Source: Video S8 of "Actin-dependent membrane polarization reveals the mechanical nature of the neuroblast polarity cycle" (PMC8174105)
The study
The authors image the plasma membrane of asymmetrically dividing neuroblasts (neural stem cells) in live brain explants from third-instar Drosophila larvae, and ask how it relates to cell polarity and the polarity protein aPKC.

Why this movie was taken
It is the aPKC knockdown test. The neuroblast expresses an RNAi against aPKC. The single grey channel is a PH domain (from PLCδ) that binds the membrane lipid PI(4,5)P2, so brighter means more marker. The label says GFP-PH, whereas the figure legend says mCherry-PH. Such markers are driven by worniu-GAL4 in the neuroblast lineage, outlining the large neuroblast and its smaller progeny cells. One panel; no clock, scale bar or apical/basal label. The paper's time-lapses generally use z-stacks every 20 s, but it is not stated whether this file is a time-lapse or a rotating projection, nor its interval; many frames are duplicates.

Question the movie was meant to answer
Does reducing aPKC change the appearance of the neuroblast membrane, and if so, how?

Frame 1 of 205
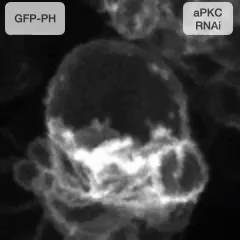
The large cell is a larval neuroblast, a neural stem cell, sitting on a cluster of small cells that are probably its ganglion mother cells and young neurons. In wild-type neuroblasts, aPKC gathers at the apical cortex in mitosis with Par-6 and Bazooka and drives fate determinants such as Miranda and Numb off that cortex. They collect basally and pass to the small daughter, while the larger one stays a stem cell. Here RNAi lowers aPKC, testing whether the membrane's own organization depends on it. The PH domain reports PI(4,5)P2-containing membrane, but folds or two apposed membranes also brighten it without any change in lipid.

The neuroblast is domed on its free side but ragged and indented where it meets its progeny, with no cleavage furrow, so it is probably in interphase. Its free surface carries a thin, dim, fairly even rim with only a few small brighter patches. Marker is strongest at the border with the progeny, in ragged sheets with short projections, probably stacked and folded membranes of several cells. Progeny usually lie basally, so the free surface is probably apical, and it shows no large marker-rich cap. That is not yet a knockdown effect: two neuroblasts recorded in the same study with GFP-tagged aPKC also carry only scattered patches there before mitosis.

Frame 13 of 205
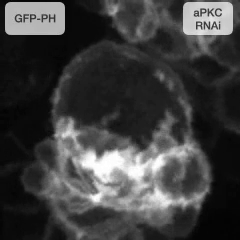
The neuroblast's membrane is remodelling at its border with the progeny, while the cell keeps its domed free side and indented base and shows no furrow. On one side a tuft sends out a few short fingers, then extends steadily along the neuroblast toward the free surface. Near the other side, a stubby tuft is replaced by a thin oblique strand, and a fine spike between them appears and is gone by the end. These extensions behave differently from one another, so the movie is probably a time-lapse of live protrusions rather than a rotating projection, although slight drift or tilt contributes.

Thin, quickly changing extensions are probably actin-supported, but the marker shows neither actin nor whether they are neuroblast folds or progeny processes lying over it. The free surface keeps its dim rim and small patches, with no spread into a cap. Membrane remodelling therefore continues with aPKC RNAi expressed, but this non-dividing stretch does not yet test how the membrane is organized in mitosis.

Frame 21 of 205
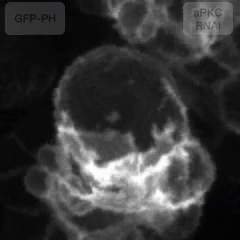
The membrane at the neuroblast–progeny border keeps turning over, and the protrusions now retract and reshape as well as grow. The tuft beside the large progeny cells, which had been lengthening toward the free surface, loses its long finger and broadens into a two-pronged fork. The oblique strand over the neuroblast face gathers into a compact patch. On the dim sheet next to it, a small spike appears and is gone by the end, leaving a straighter edge. Such independent changes, while the neighbouring progeny largely hold their arrangement, strengthen the time-lapse reading. They probably reflect local actin assembly and disassembly, though folds moving through the imaged depth could contribute.

On the flank above the fork, separate patches become a narrow streak along the rim, perhaps a fold aligning with the surface; brightness alone does not show more PI(4,5)P2. The neuroblast still shows no furrow and no marker-rich cap, and its base is still pressed inward by the progeny, so membrane organization in mitosis is still untested.

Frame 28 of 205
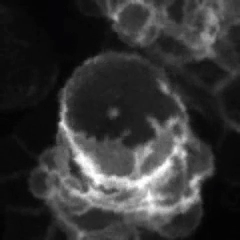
The neuroblast is rounding up, probably as it enters mitosis. Its progeny-facing side, ragged and pushed inward before, bulges into the progeny and becomes a smooth arc, while the opposite pole and one flank draw in slightly, so the outline is now close to a circle. This takes about one minute if volumes were collected every 20 s. In other animal cells, mitotic rounding comes from a stiffening actomyosin cortex plus rising internal pressure; neither is labelled here, and a shift in the imaged depth could add to the change.

The marker along this border now lies in a continuous bright crescent, probably because neuroblast and progeny membranes are pressed together edge-on, not because PI(4,5)P2 has risen. Dim sheets with jagged edges still spread over the neuroblast face, the fork opens wider, and a thin stalk lengthens and tilts between the sheets, so rounding has not erased these folds or processes. The free surface still has only its thin rim and flank streak, with no cap and no furrow.

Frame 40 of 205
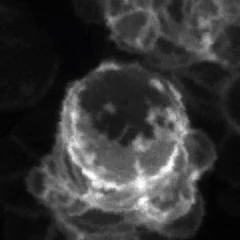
The neuroblast's surface membrane is reorganizing while the cell stays round and unfurrowed. On one flank, the bright crescent against the progeny separates into layers and then breaks into patches, supporting the idea that it was stacked membrane rather than a lipid-rich zone. The dim sheet beside it creeps up that flank toward the free pole. Across the neuroblast face, the stalk thins and parts from its tip, leaving a compact clump and a short spike, while the fork on the opposite flank becomes a holed mesh.

The free pole, previously almost bare, draws in by about 8% of the cell's diameter and gains a small raised patch that grows steadily into a short arc. The neighbouring group just beyond the pole moves the same way, while tissue beside the progeny holds still, so the retreating pole is probably pulling its neighbours rather than the whole sample drifting. In wild-type neuroblasts, aPKC patches move apically and merge in early mitosis (PMC6524966); membrane here may be feeling a similar cortical pull, with or without residual aPKC. The patches remain scattered.

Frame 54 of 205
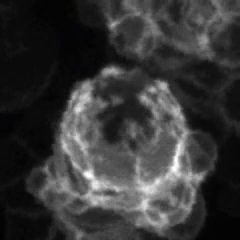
The neuroblast's surface membrane is shifting steadily toward the free pole. On both flanks, scattered patches and sheets creep poleward and thicken into patchy shoulders, so mean marker over the free-pole half rises by about 60% while the progeny-facing half loses about 10%. A clump on the face pulls away from the spike below it, opening a small gap, then broadens into the bare area as the faint stalk there is lost.

The free pole keeps drawing in, leaving its arc on a small knob between the shoulders, and the neighbouring group beyond it follows again. The border with the progeny flattens and loses its continuous bright crescent. Membrane, cell shape and neighbours moving together suggest cortical contraction or flow that also tugs on the tissue, though actomyosin is unlabelled and changing depth could contribute. In wild-type neuroblasts, aPKC patches flow to the apical pole over about four minutes early in mitosis (PMC6524966).

Poleward movement therefore persists with aPKC RNAi expressed, through residual aPKC or an aPKC-independent pull. The shoulders do not merge over the pole, and there is no furrow.

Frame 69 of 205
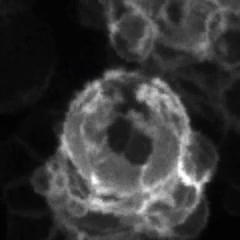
The neuroblast is again nearly round, and its surface membrane is sorting into two zones, as expected if it is in or entering mitosis. The poleward narrowing seen before does not continue: the pole's knob blends into broader, rounder shoulders. Patchy membrane concentrates in the free-pole half, where one shoulder thickens into a compact cluster, while the progeny-facing half becomes a smoother, more even sheet.

Between them, the clump on the face shifts poleward, and the small gap below it widens quickly, then more slowly. It leaves two smooth-edged, marker-poor windows separated by a faint seam. The windows are as dim as the bare neuroblast face was earlier, so they are probably ordinary single-layer surface left uncovered as folds move poleward and the sheets beside the progeny draw back. A super-resolved neuroblast from the same study, labelled with another membrane marker and no RNAi, has a similar layout, with patches over one half and a smooth, ridged sheet over the other.

The contact with progeny also changes, its brightest stretch shifting to a junction between small cells. Polar enrichment of folds thus persists with aPKC RNAi expressed, but the patches remain separate, and there is no furrow.

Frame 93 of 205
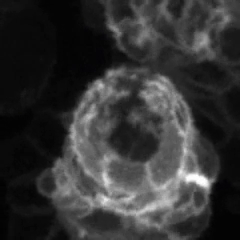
The neuroblast holds a polarized membrane pattern, probably through metaphase. Marker over its free-pole half stays within about 10% of its earlier level, the pole stops drawing in, and the neighbouring group beyond it stops moving. The cell shifts sideways with little net change in width or length, and no furrow appears. In wild-type neuroblasts, the aPKC cap is likewise stable for about four minutes through metaphase (PMC6524966); the plateau here lasts a little over three minutes if steps are 20 s.

Within this plateau the polar folds rearrange without fusing: the compact shoulder cluster develops thin strands along the flank, the opposite shoulder also turns streaky, and the clump on the face bends into an arch and then breaks up. Staying patchy need not mean that aPKC is missing, because control neuroblasts in metaphase carry many separate apical protrusions rich in this marker (PMC10331462).

The marker-poor windows widen early, then hold their size while their far edge frays. Their seam persists, and sharper ridges divide the smooth progeny-facing sheet into panels, probably where folds or sheets meet. The bright junction between progeny compacts into a thick bar, most likely stacked membrane.

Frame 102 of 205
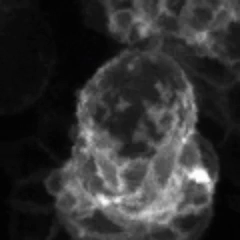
The neuroblast is probably entering anaphase: after a quiet start, it elongates abruptly along the pole-progeny axis. The free pole first loses its ragged edge, then swells outward as a smooth dome with a thin, dim rim, advancing about 15% of the cell's diameter in two image steps and pushing the neighbouring group outward. The progeny-facing end moves much less and its flanks narrow toward it, perhaps the first sign of an off-centre furrow, though no cleft is clear yet. In wild-type neuroblasts, a basally directed flow clears myosin from the apical cortex at anaphase onset (PMC5680339), letting that side expand; myosin is not labelled here.

The polar shoulders break into islands as patchy membrane shifts to the flanks and toward the progeny, reversing the earlier poleward gathering, and marker over the free-pole half falls by over a third. Folds may be opening to supply surface for the swelling pole while cortical flow carries others away. Control neuroblasts also lose their apical protrusions as the apical cortex expands (PMC10331462). The smooth panels near the progeny narrow as their bordering ridges tilt together, consistent with squeezing there.

The earlier patches thus probably belonged to mitosis before anaphase.

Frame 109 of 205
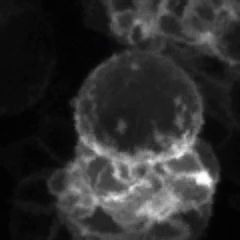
The neuroblast is now cleaving unequally, which supports the earlier anaphase reading. Its flanks pinch in close to the progeny, fastest early in the interval, and a bright, curved boundary forms across the cell. Beyond it lies a large, nearly spherical daughter, the future neuroblast, which widens as its free pole holds position. The smooth panels on the progeny side shrink into a crowded band of small compartments. This band probably contains the new ganglion mother cell, though its outline cannot be separated from older progeny, nor can furrow closure be confirmed.

Membrane patches on the large daughter's face move toward the cleavage zone, and some merge with it, leaving its free half smooth and dim. Cortical flow toward a contractile ring could carry them, while the expanding surface flattens other folds. The boundary's brightness can come from two apposed membranes plus gathered folds, without extra PI(4,5)P2. Size asymmetry and furrow-directed membrane movement thus persist with aPKC RNAi expressed, although residual aPKC is unknown.

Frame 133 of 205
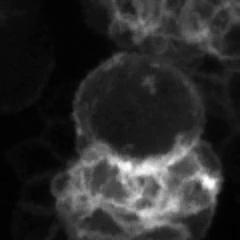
The large daughter, the future neuroblast, is probably finishing cytokinesis: it keeps its size and near-round shape while the last flank patches reach the cleavage boundary. The flank cluster moves down and merges, and the isolated face patch follows more slowly, fading near the boundary. The boundary then thickens and brightens most in the second half, when few patches are still arriving. In other neuroblasts, actin-rich protrusions form between the two daughters at the cleavage site after cytokinesis (PMC10331462); new protrusions or folds there probably add to the apposed daughter membranes, though overlying progeny sheets could contribute.

Near the free pole, a tiny patch enlarges into a lobed cluster and shifts a short way onto the face, showing that the smoothed pole can become textured again.

On one flank, just on the progeny side of the boundary, a small thin-walled round compartment swells out in mid-interval and shrinks again by the end. It is probably a transient bleb, perhaps of the new ganglion mother cell, or a small cell passing through the imaged depth. Beneath the boundary, a bright strand between small cells curls and breaks up as the compartments become larger and rounder. The new ganglion mother cell still cannot be singled out, nor abscission judged.

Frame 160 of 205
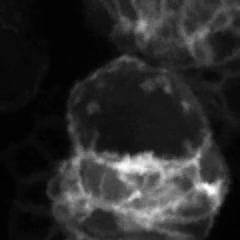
The large daughter, the future neuroblast, is probably leaving mitosis: its cortex seems to be relaxing as it loses its near-spherical shape. Over the interval the free pole gradually tapers to a blunt point, one flank straightens and the base spreads against the progeny, turning the curved cleavage boundary nearly flat. In other cells, falling cortical tension and renewed adhesion after division produce such shapes; neighbouring groups and shifting depth could add to it.

Its surface also becomes textured again, supporting the earlier hint. Patches appear on both flanks mainly from mid-interval, and the lobed cluster near the pole gains neighbours, forming a broken arc. Strands rise from the boundary, whose bright centre turns ragged, like the border before mitosis. Folds are probably re-forming as the surface slackens, without needing new PI(4,5)P2.

Several progeny compartments gain clearer, more angular outlines, and a strand between them shortens into a bright bar. Membrane folding thus recovers with aPKC RNAi expressed, but the patches stay scattered.

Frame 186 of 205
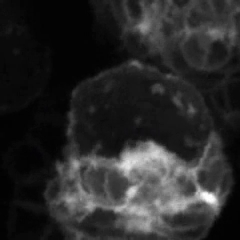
The large daughter, the future neuroblast, is probably settling into interphase: its progeny-facing border, flattened after cleavage, is pushed inward again. The central part of this border rises as a ruffled mound, mostly in mid-interval, then broadens with little further rise. The mound resembles the inward-pushed border before mitosis. The new ganglion mother cell may be rounding and pressing against the softened neuroblast, as vague compartments lie beneath the mound. Membrane sheets spreading over the neuroblast face could look the same, and the marker turns diffuse there, as it would for sheets seen face-on.

The neuroblast's free pole becomes blunter and the flank bearing most of the patches rounds out, so the taper does not continue. The broken arc near the pole resolves into a short row of discrete patches on that flank, while those on the opposite flank fade. Folds thus redistribute without forming a cap with aPKC RNAi expressed. A neighbouring group also changes, so drift in depth may contribute.

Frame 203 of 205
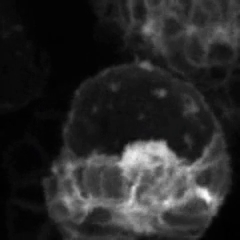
The large daughter, the future neuroblast, keeps its indented interphase-like border with the progeny while its free side rounds out, losing the blunt point and flank corner, mostly late. That could reflect recovering cortical tension or growth, or a changed imaging depth, since a neighbouring group also shifts.

The central mound hardly rises but fills in to a compact, flat-topped mass with a serrated edge. No single smooth cell outline emerges beneath it. Because it developed from the bright centre of the cleavage boundary, layered folds and protrusions at the contact between the new daughters now seem likelier than a rounded ganglion mother cell pressing upward. Below, a short bar draws out into a thin strand, probably a cell contact or process stretched between mound and progeny.

Surface folds keep turning over: the pole patch becomes a knob with a fine spike, the flank row merges into a meshwork, and a patch reappears on the opposite flank. Through this one division with aPKC RNAi expressed, folds gathered at the free pole, held there until the cell elongated, spread toward the furrow and recovered. The membrane therefore completes its cycle; whether aPKC sharpens the polar gathering cannot be told from one knockdown cell.

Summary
A neuroblast renews itself by dividing into a large stem cell and a small ganglion mother cell. This one appears to complete one such unequal division. The movie has no clock, but its images change at the same spacing as a clocked movie from the study, so each step is probably 20 s and the whole recording about 28 minutes.
- Frames 1–21: Thin membrane extensions grew and retracted where it met its progeny, while its free surface stayed nearly bare.
- Frames 21–28: It rounded up, probably entering mitosis.
- Frames 28–69: Patchy folds moved up both flanks and gathered in the half facing away from the progeny, presumably apical. That pole drew in and neighbouring tissue followed until about frame 54.
- Frames 69–99: The polarized pattern held, probably through metaphase, while its folds rearranged.
- Frames 99–109: The free pole sprang outward, pushing its neighbours, and the cell pinched near the progeny as folds spread toward the cleavage zone.
- Frames 109–133: The last patches reached that boundary, which then brightened.
- Frames 133–203: The large daughter softened, regained scattered patches and was indented again by its progeny border.

Contracting and relaxing cortical actomyosin probably drove this, but it was not labelled.

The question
Expressing aPKC RNAi did not visibly stop the membrane cycle. Marker over the free-pole half more than doubled (frames 28–69), stayed within about 15% of its peak until the cell elongated (frame 99), then fell by over a third in two steps. If steps are 20 s, gathering is clearest over about four minutes and the plateau also lasts about four, close to the timing of wild-type aPKC cap formation and persistence (PMC6524966). Control neuroblasts likewise enrich this marker apically up to metaphase and lose it at anaphase (PMC10331462), and size asymmetry also survived.

The folds never became one continuous cap, but that alone is weak evidence of a defect: control metaphase cells carry many separate apical protrusions (PMC10331462). In one neuroblast from this study with GFP-tagged aPKC, large patches did move poleward and blend into a bright polar rim, so aPKC might still sharpen the gathering. The movie cannot settle this: it shows one cell, imaged differently from that comparison, with no measure of remaining aPKC. Brightness also cannot separate folding from PI(4,5)P2 change.

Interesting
1. Folds as a membrane reserve. Polar folds vanished as the free pole expanded (frames 99–109) and patches returned as the daughter slackened (133–160). They may supply surface for division. Moderately sure. Test: measure total membrane area in full volumes, block exocytosis, and inhibit actin.

2. The division moves its neighbours. The group beyond the free pole moved toward the neuroblast as that pole retreated (frames 21–54) and was pushed back when it expanded (99–102), while tissue beside the progeny stayed almost still. The neuroblast probably pulls and pushes through a physical contact. Fairly sure of the movement, less of the cause. Test: cut the contact by laser or inhibit neuroblast myosin.

3. A persistent bright bar between progeny. It formed at a junction by about frames 61–69 and can be followed step by step to frame 203, outlasting the division, so it is very probably one structure. It could be stacked membrane, a midbody remnant or a lipid-rich contact. Test: midbody and adhesion markers plus a second, lipid-independent membrane marker.

